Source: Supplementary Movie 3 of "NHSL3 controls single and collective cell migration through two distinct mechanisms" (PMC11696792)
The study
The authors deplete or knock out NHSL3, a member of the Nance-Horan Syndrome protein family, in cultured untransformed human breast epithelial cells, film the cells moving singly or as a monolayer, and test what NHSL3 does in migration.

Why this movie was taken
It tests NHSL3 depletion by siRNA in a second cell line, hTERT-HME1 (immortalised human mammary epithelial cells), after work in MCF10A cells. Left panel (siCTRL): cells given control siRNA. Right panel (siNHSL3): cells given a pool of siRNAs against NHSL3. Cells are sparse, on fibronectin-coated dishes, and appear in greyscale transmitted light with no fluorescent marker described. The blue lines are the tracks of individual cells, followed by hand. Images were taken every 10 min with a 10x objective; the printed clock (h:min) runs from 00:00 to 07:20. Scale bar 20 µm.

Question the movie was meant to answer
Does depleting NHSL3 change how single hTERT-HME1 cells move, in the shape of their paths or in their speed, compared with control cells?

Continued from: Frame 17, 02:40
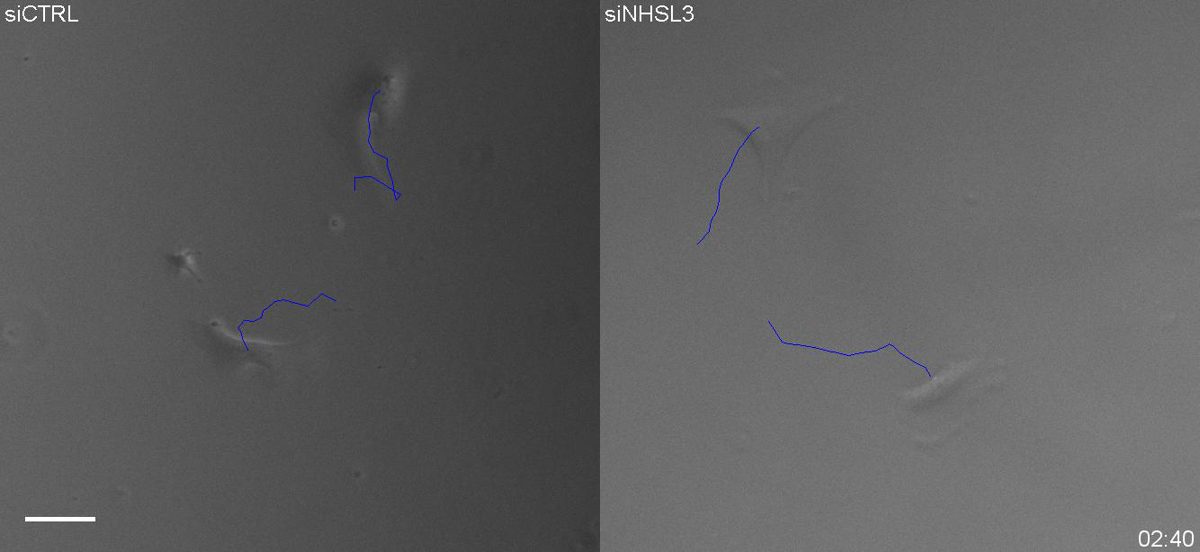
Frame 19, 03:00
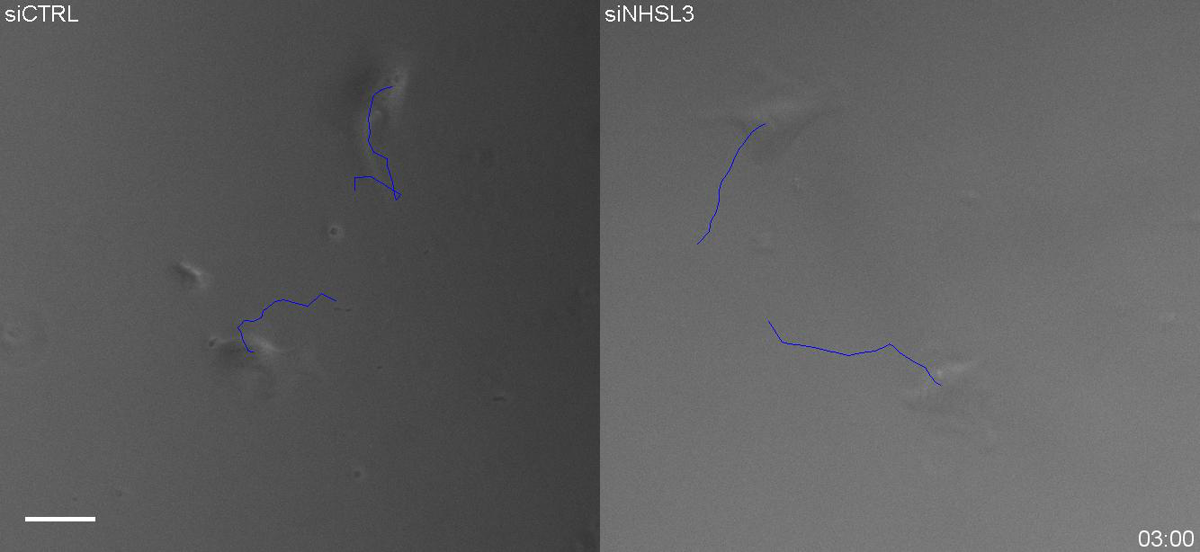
All four cells are now remodelling more than they travel, netting only 2–4 µm in 20 minutes, so slow phases occur with or without NHSL3. The upper control cell moves about 3 µm sideways, then nearly stalls. Its long body and broad flank margin barely change, and a long process still trails along its earlier path, so the new bend probably reflects uneven traction rather than a new front. The lower control cell gains about 2 µm as its crescent gathers into a shorter, thicker body and one tip draws in, probably by contraction, while the other tip stays put.

The separated piece stretches, then shortens into a small spindle, ending about 4 µm nearer its former body. That fits recoil along a residual tether or independent crawling; no bridge is visible.

The lower depleted cell narrows into a bar and then flattens, advancing 3–4 µm along its bent path. Its front remains as a thin edge about 9 µm ahead of the body, so it is slowing without losing polarity. The upper one gains about 2 µm as a trailing tip retracts. Speed does not separate the conditions, but both depleted paths are still straighter than either control path.

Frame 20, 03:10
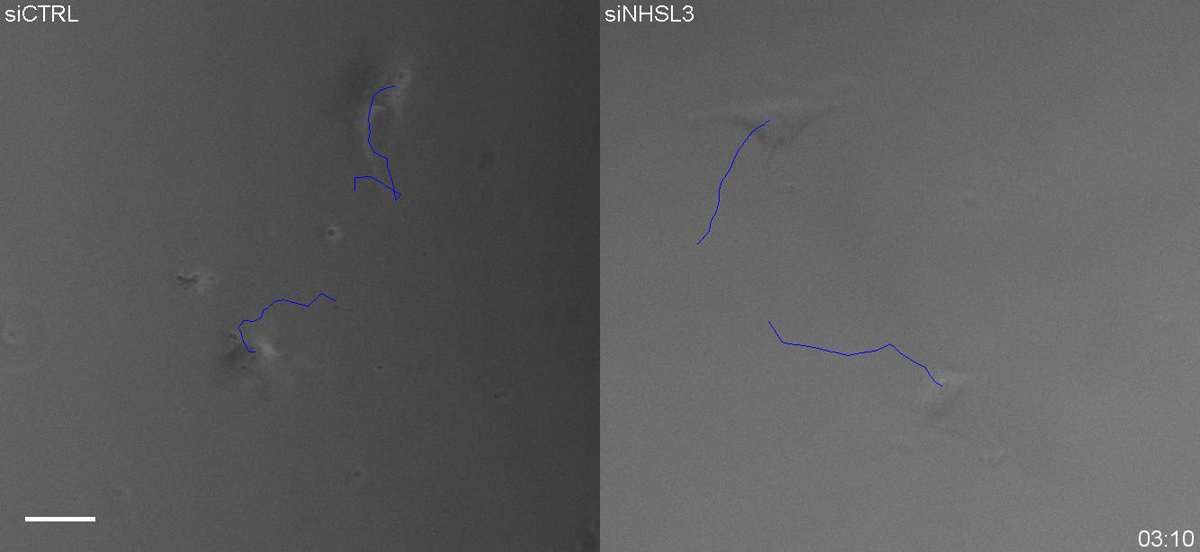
The slow phase continues in all four cells: each tracked body gains only about 1–2 µm, little more than the uncertainty of hand tracking, so only shape changes carry information here. The lower control cell is still contracting. The side tip that had stayed put is no longer distinct, and the body now ends several micrometres closer in, probably because its adhesions let go under myosin tension. That removes a lateral anchor, but the body has not yet moved off. The separated piece changes from a spindle to an irregular, spiky form without travelling much, so it is still remodelling; no tether is visible. The upper control cell holds its long body and flank margin.

The upper depleted cell appears as a broad triangle with two drawn-out tips, behind a wide, thin leading edge. This suggests a front spread between lateral adhesions, although a focus shift probably sharpens the outline. The lower depleted cell looks fainter, but a thin edge still lies ahead of its body and one corner of it has pushed out to about 20 µm. Both depleted cells thus keep a front on the same side while their bodies pause. A shared pause says nothing yet about NHSL3.

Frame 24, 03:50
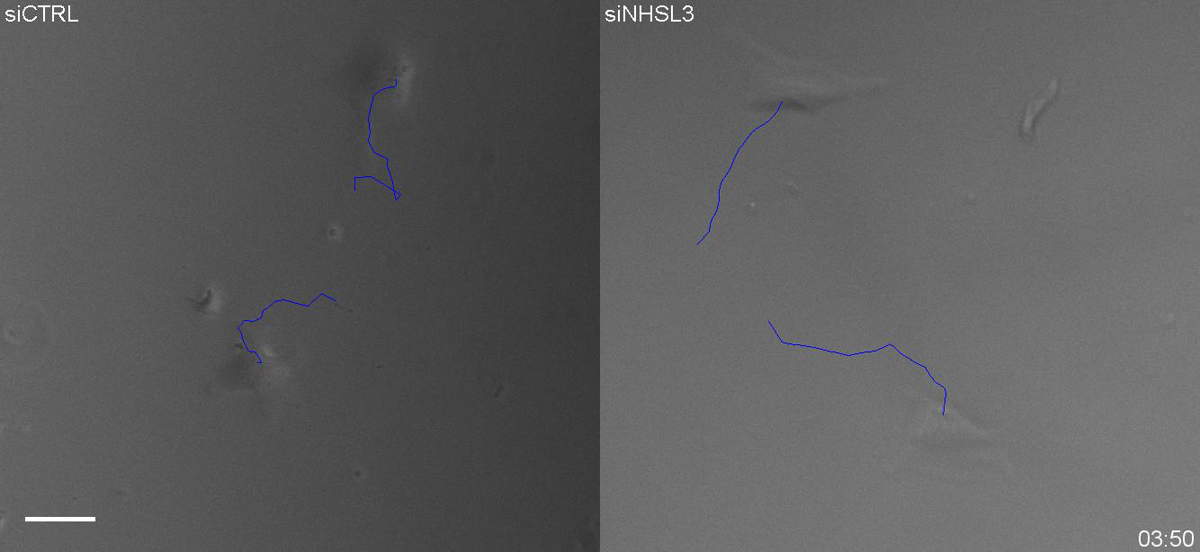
Both depleted cells leave the shared slow phase, while the control cells stay nearly stalled. The upper depleted cell pulls in one lateral tip by about 12 µm, then opens a thin sheet well ahead on that same side. Its body narrows into a bar and advances about 6 µm, so tip release probably freed membrane and adhesion for the new front. The lower one spreads the thin edge it had kept through the pause into a wide fan, and its body follows about 9 µm, fastest at the end. It therefore resumes by using an existing front.

The control bodies gain only 2–4 µm. The long process trailing behind the upper one fades from view, probably by retraction, yet the body does not move off. The separated piece rounds into a small crescent and drifts steadily about 6 µm, ending nearer its former body. With no bridge visible, that gradual pace favours crawling over elastic recoil.

Over whole tracks, lengths overlap (roughly 48 and 67 µm depleted, 64 and 47 µm control), but net displacement is about 85–95% of path length in the depleted cells and 55–60% in the controls. That favours straighter siNHSL3 paths, though two cells per condition remain few.

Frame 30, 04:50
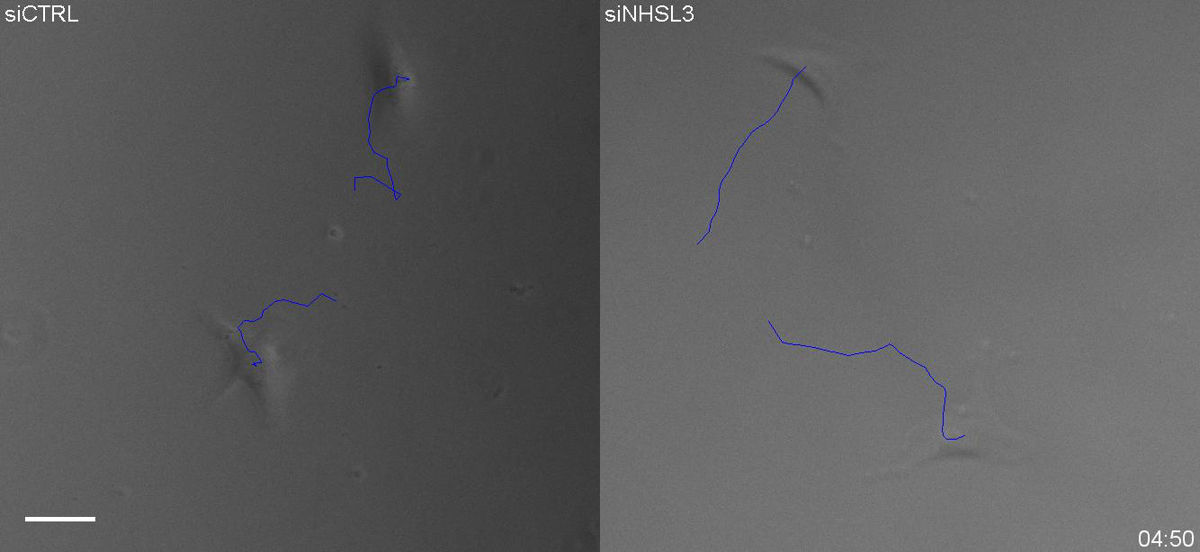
The control cells are spreading without choosing a front, while the depleted cells still travel about 12–13 µm over the hour. The lower control cell nets only about 2 µm and becomes star-shaped, with processes pointing several ways, probably because competing protrusions balance each other. Its separated piece extends toward the body, and at 04:10 a faint strand seems to span the gap. By 04:20 the piece has gone and a process projects from the body at that spot, lengthening afterwards. Contact followed by fusion is a reasonable guess, but the piece may simply have detached. The upper control cell lengthens across a 3–4 µm shift.

The upper depleted cell repeatedly stretches and shortens its lateral tips, ending as a compact crescent, yet advances steadily on almost one heading. Its front thus survives large side contractions. The lower one changes course: its fan draws out into opposed ends roughly 50–60 µm apart while a thin tail holds at the rear, the body slows, then turns sideways over the last 20 minutes, probably in a traction contest between the ends.

Despite that turn, net displacement is roughly 80–95% of path length in depleted cells and 50–60% in controls, while total lengths overlap. This favours greater persistence under siNHSL3, still from two cells each.

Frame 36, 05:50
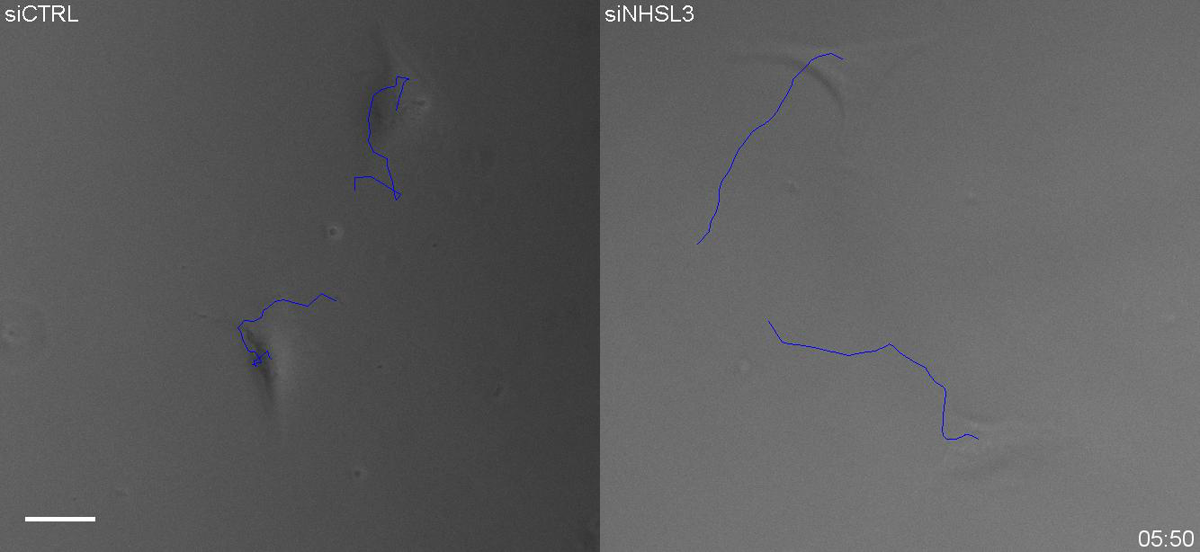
The control cells keep remodelling without leaving, while the depleted cells resolve or absorb turns. The upper control cell gradually backtracks about 9 µm alongside its earlier path. Its body broadens and one end stays drawn into a long tip, so its former front has lost control of direction. The lower control cell loses its star shape: one process retracts, another thins into a filament and a broad margin persists on the opposite flank. One side may now be winning, but the body has followed only 4–5 µm.

In the lower depleted cell, one of the two opposed ends retracts about 12 µm in the first 20 minutes, and its thin rear tail is gone by 05:20. The body had already begun to turn before most of this retraction, so release probably completes the turn rather than starting it. It then creeps about 4 µm toward the surviving, spreading side, which supports the traction-contest reading. The upper one advances 11–12 µm but turns markedly, still as a wide crescent, so siNHSL3 cells are not locked to one heading.

Net displacement is now roughly 80–90% of path length in depleted cells and 35–45% in controls, with total lengths overlapping. This strengthens the case for persistence over speed, though only two cells each.

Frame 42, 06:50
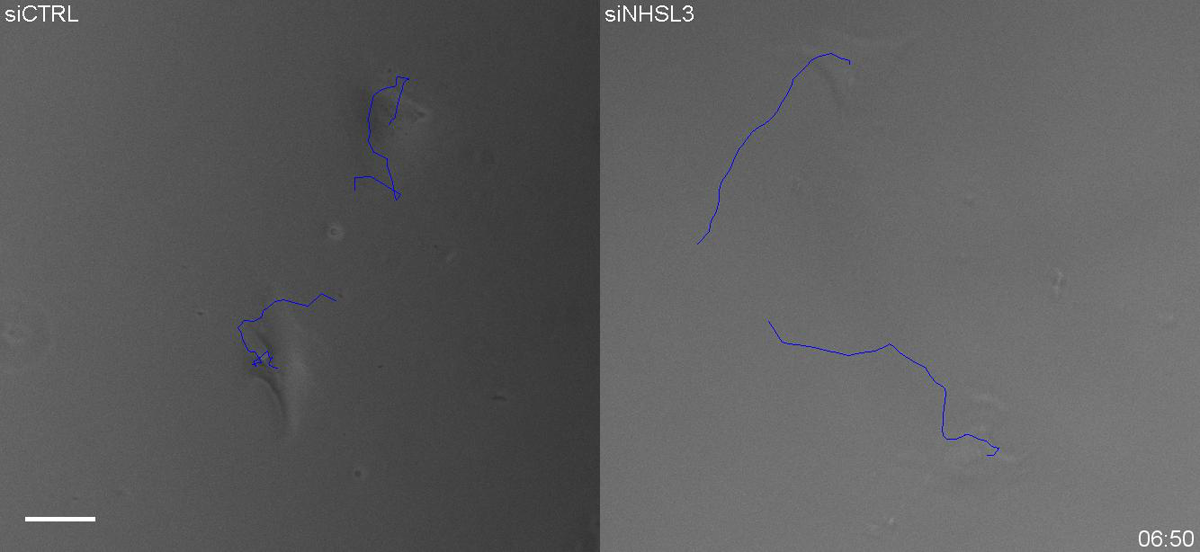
All four cells are in a slow phase again, and their protrusions and rear adhesions are being rearranged more than their positions. The lower control cell settles its contest: its thin filament fades from view, its rear becomes smooth and concave, and it forms a crescent behind the broad flank margin. The body still nets only about 3 µm, so polarity is returning ahead of travel. In the upper control cell, the long tip thins but persists for most of the hour, then breaks down to a small remnant in the last 20 minutes. The body shifts about 4 µm the opposite way over the same period, which fits release of a restraining anchor and continues the backtracking.

The upper depleted cell gains only 2–3 µm. Its broad edge stays drawn between side tips, but the body edges away from it, so that edge no longer sets the path. The lower one advances about 6 µm as a long oblique bar with a thin tail. Between 06:40 and 06:50 the tail is reduced to remnants and the leading end draws in about 9 µm or more, just as the body doubles back about 3 µm. Loss of its leading end probably allows the reversal, so siNHSL3 cells can turn sharply too.

Net displacement remains roughly 80–90% of path length in depleted cells and 25–40% in controls, with overlapping total lengths.

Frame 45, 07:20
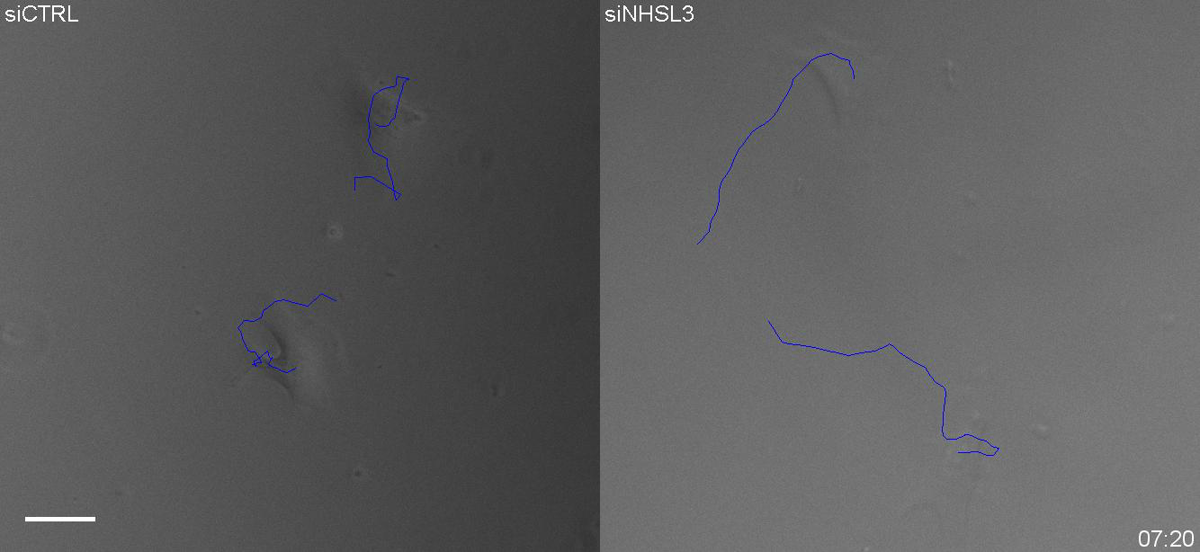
The lower control cell finally commits to its rebuilt front, while both depleted cells keep turning. In that control cell the broad flank margin extends several micrometres and the lower tip shortens by roughly 8 µm. The rear becomes a deep concavity and the body follows about 5–7 µm toward the lamella, probably as rear contraction couples to a single branched-actin front. The upper control cell turns sideways about 4 µm, with no clear new front.

The lower depleted cell continues doubling back for 8–9 µm, so this is a real reversal. Faint sharp margins now mark its new trailing side and an arch on its opposite flank, suggesting a re-spread thin sheet, but no lamella can be identified ahead. The upper one curves another 4–5 µm, then nearly stops; the far tip of its broad edge shortens by about 13 µm, so its old front is being withdrawn as the body turns away.

Net displacement ends near 65% and 80% of path length in depleted cells, against roughly 25–30% in controls. Path lengths are about 80–105 and 70–90 µm. The movie therefore favours straighter paths under siNHSL3 without a clear speed change. The late reversal shows that turning remains possible, and two cells per condition can only illustrate the effect.

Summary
Single mammary epithelial cells crawl by opening a lamella, probably pushed by Rac–WAVE–Arp2/3 branched actin, gripping fibronectin through integrins and contracting the rear. By 00:30–00:50, cells in both conditions had polarised, most as crescents behind a broad front, so NHSL3 depletion did not prevent spreading or lamella formation. Control cells then turned often. The lower one left adhesions behind at 01:50, divided its cytoplasm around 02:20, stalled with several processes by 04:50, and rebuilt one front by 07:20. The upper one surged at 00:40, turned by 01:20 to move lengthwise with its lower end as tail, then stalled from about 03:00 and backtracked after 04:50. Depleted cells also paused, around 03:00–03:10, but kept thin leading edges and resumed behind them by 03:50. The upper one kept its heading until about 05:00, then curved round. The lower one drew out between opposed ends by 04:50, turned as one end retracted, and reversed at about 06:40 as its leading end drew in. In both conditions, release of an end and choice of front shaped the route.

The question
Partly. In this example, depleted cells follow straighter paths. At 07:20, net displacement is about 65% and 80% of path length under siNHSL3, against 25–30% in controls; these ratios do not depend on the scale bar, though such a ratio varies with track length and speed (PMC8478917). Path lengths overlap (about 80–105 versus 70–90 µm, or 11–14 versus 10–12 µm/h), so no clear speed change shows, although the lower depleted cell is fastest. At 00:50 one control cell makes the whole difference; by 02:20 both depleted paths are straighter (above 90% versus about 45% and 80%), and the depleted ratios fall late as both cells turn. The authors' MCF10A siRNA movie shows the same contrast, again in two tracked cells per condition. Two hand-tracked cells per condition illustrate greater persistence but cannot establish it, and the movie shows neither knockdown level nor rescue.

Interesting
First, the lower control cell sheds a piece that keeps remodelling and drifts back toward it (clear by 02:20 and 03:50). A faint strand seems to join the two at 04:10, and by 04:20 the piece has gone. It could be a nucleus-free fragment that crawls by itself; in other cell types, enucleated cells can still polarise and migrate on flat surfaces (PMC7500557). I am fairly sure it separated, but unsure of crawling, rejoining or a hidden tether. Membrane and nuclear labels at higher magnification would tell.

Second, the upper depleted cell pulls in long lateral tips yet keeps its heading (03:50–04:50), while control cells stall with competing or undirected protrusions. NHSL3 loss might stabilise one dominant front, as NHSL1 depletion also raises persistence in MCF10A cells (PMC10272187), whereas NHS loss lowers it in hTERT-HME1 cells (PMC13578402). Confidence is low, from few cells. Imaging WAVE or Rac activity, with siRNA-resistant rescue and Arp2/3 inhibition, would test it.

Third, turns often coincide with release of one end: the lower depleted cell at 02:00, 04:50 and 06:40, the upper control cell after 06:30. Only at 02:00 does release clearly come first; near 04:50 the body starts turning before most of the retraction. Adhesion release may gate or complete steering independently of NHSL3, but the cause is unproven. Traction-force microscopy with labelled paxillin, plus local laser cutting of tails, would test it.

